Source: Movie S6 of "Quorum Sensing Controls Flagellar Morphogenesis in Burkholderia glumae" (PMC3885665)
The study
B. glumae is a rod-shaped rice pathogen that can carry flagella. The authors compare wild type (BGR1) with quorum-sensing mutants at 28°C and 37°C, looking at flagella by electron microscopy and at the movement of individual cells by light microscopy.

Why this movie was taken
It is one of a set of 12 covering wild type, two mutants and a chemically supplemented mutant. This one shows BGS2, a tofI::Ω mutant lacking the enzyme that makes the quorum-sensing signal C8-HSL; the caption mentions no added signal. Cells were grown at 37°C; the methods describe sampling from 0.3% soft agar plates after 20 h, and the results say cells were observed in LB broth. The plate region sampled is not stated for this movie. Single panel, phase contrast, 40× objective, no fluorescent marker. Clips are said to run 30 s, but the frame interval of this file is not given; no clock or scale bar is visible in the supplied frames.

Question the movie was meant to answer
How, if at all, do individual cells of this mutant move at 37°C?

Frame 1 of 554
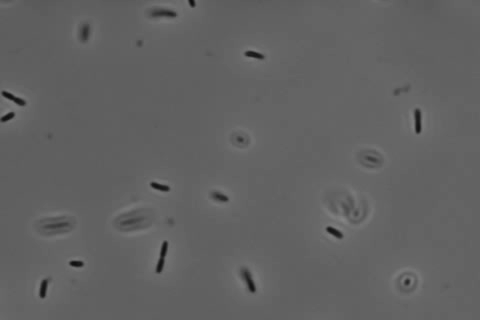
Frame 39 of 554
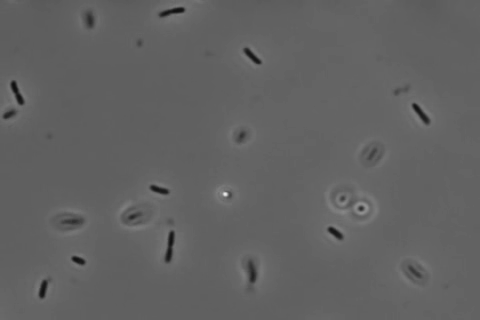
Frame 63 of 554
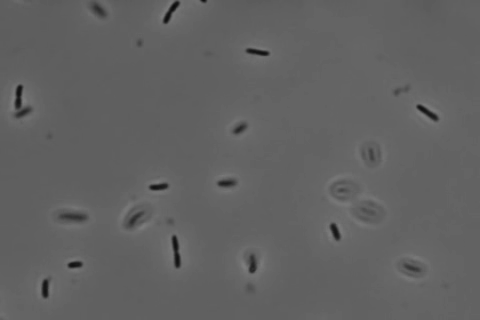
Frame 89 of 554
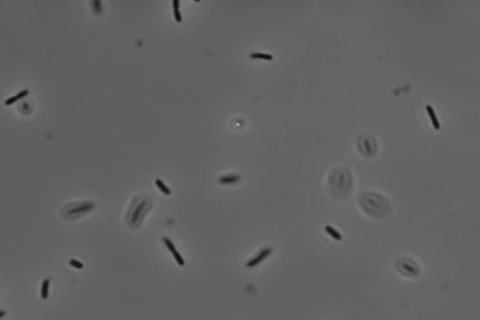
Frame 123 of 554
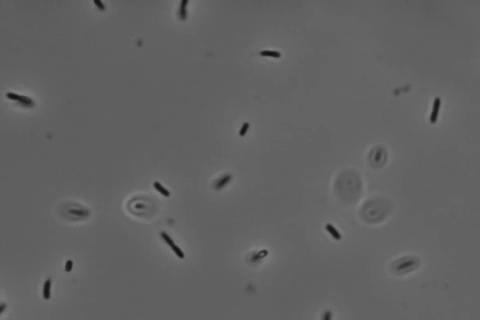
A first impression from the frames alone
A short rod stays put for about two thirds of the clip, then leaves the focal plane and drifts off: possible detachment from the glass. Seen: from frame 1 to about 367 this rod rocks and tips, but its centre stays within roughly half a body length, while neighbours such as the central waisted pair drift well over a body length. From about frame 379 it moves steadily up and to the right with the general drift. It is blurred from about 411 to 525 and sharp again by 537. My notes counted only two held rods and treated this one as free. Inference: weak, reversible surface attachment followed by lift-off, in a cell that shows no swimming. In other bacteria, reversible attachment often involves flagella; here a pilus, other adhesin or polysaccharide would be candidates. Slow flow and hindered diffusion close to the glass are the main alternative.

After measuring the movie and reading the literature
Short non-swimming rod lingers, then drifts away
One short bacterium that was not swimming jiggled around one spot for about two thirds of the clip while most neighbours drifted, then blurred and drifted too; a loose, temporary hold on the glass is possible, but chance jiggling in slow fluid near the glass fits about as well.

The test that would settle this, height above the glass or release under gentle flow, cannot be made from this file, and most tests for a tether on the named rod came out negative. The observation stands; the detachment reading is undecided.

B. glumae lacking its quorum-sensing signal rarely has flagella at 37°C: about 93% of counted cells had none (Figure 3), and flagellar gene expression is very low (Figure 2). The paper calls these cells nonmotile and draws their 2-second tracks as dots. Over the full clip a slow common drift carries most cells right and up, while still specks show the stage did not move.

Of 11 tracked rods, 2 held then drifted, 2 stayed held and 7 drifted. The named rod kept its place for about 340-360 frames, wandering little more than half a body length from its mean, when drift alone should have moved it over 30 px on each axis. Another rod drifted in nearby. One break near frame 360 fits far better than a straight line or simulated free walks. Blurring began shortly before the drift.

Against attachment, it jiggled as freely during the hold as free cells do, unlike the held rods. It turned and tipped, showed no anchor point, and its path did not reject a random walk. Drift-free diffusion would look as confined in about 3% of cells; with measured drift, about one chance in nine among twenty. One of 11 rods in S12 paused as compactly after drifting freely. For attachment, sharp free cells drifted as fast as moderately blurred ones, so no slow layer is evident.

A second rod, at (160,187), is the better candidate: it stayed within about 2 px rms for 230 frames, then drifted about 40 px while sharp. Its mobility doubled, but 2 of 21 other rods show as large a rise, and drag near the glass could also slow it. With its own low mobility, such a stay is rare if drift acts (0.2%) but not if it does not (8%).

No S12 rod of 11 began held and then drifted. Two of 11 against none of 11 supports no claim about strains.

The nearest known work describes reversible attachment in Pseudomonas, including departures of cells without a labelled flagellum. What remains new is a possible instance in one or two cells of this mutant. I found no report of it in a limited open-access search. The cause is untested.

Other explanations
1. Chance hold in slow fluid near the glass, then diffusion up into faster flow: about 45% for the named rod. For: free-like mobility, free turning and tipping, defocus before drift, an equally compact pause in one free S12 rod. Against: among 65 windows of free cells, sharp ones drift as fast as moderately blurred ones (5.8 ± 0.7 against 5.0 ± 1.2 px per 40 frames; the six blurriest 9.4 ± 2.7); tri3 and n5 drift while sharp. Height was not measured.
2. Pause of the whole flow: under 5%. Free cells kept moving through frames 1-360.
3. Stage movement, repeated frames or refocusing: under 2%. Specks and held rods stay put.
4. Tracker error or identity swap: under 3%. Checked by eye.
5. Swimming away: under 3%. Late velocity resembles the common drift and mobility stays Brownian.

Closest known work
NEAREST: PMC7042694 (passages opened). P. aeruginosa reversible attachment; most cells that land detach, and some detachments occur in cells without a labelled flagellum. Same: hold then departure of single cells. Differs: species, flow cell, long time scale, many cells. Left as new: at most a possible instance, 1-2 cells, in B. glumae BGS2 at 37°C.
PMC6759568 (passages opened): P. aeruginosa surface attachment and detachment rates; MSD slope separates attached (about 0) from drifting non-motile cells (about 1). Same measure; differs in species and flagella.
PMC5491521 (passages opened): cocci on glass held by several reversible tethers with confined Brownian motion. Differs: nanometre amplitudes, and it argues whole cells do not detach.
PMC6978641 (passages opened): BGS2 makes normal cellulase-sensitive pellicles at 28°C. Same strain; differs: flagellum-dependent, 28°C, no single-cell adhesion.
PMC6855561 (search abstract only): P. aeruginosa attaching by its flagellum, many cells detaching quickly.

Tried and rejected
First tracker (broad smoothing) lost the target; replaced by a local window tracker. Forward newcomer track jumped onto the upright rod, discarded. n9's later track hopped to another rod, so it and other doubtful tracks were cut. Anchor search: nothing in the target, positive in one held rod. Search for a slow sharp layer: none found. Rise in mobility as proof of release in the second rod: weakened, since 2 of 21 other rods match it. S12 cell 12's late pause: beside other rods while drift weakens in several cells, so not called adhesion, but kept as evidence against rarity. S12 cell 13 excluded because its track hopped between rods.

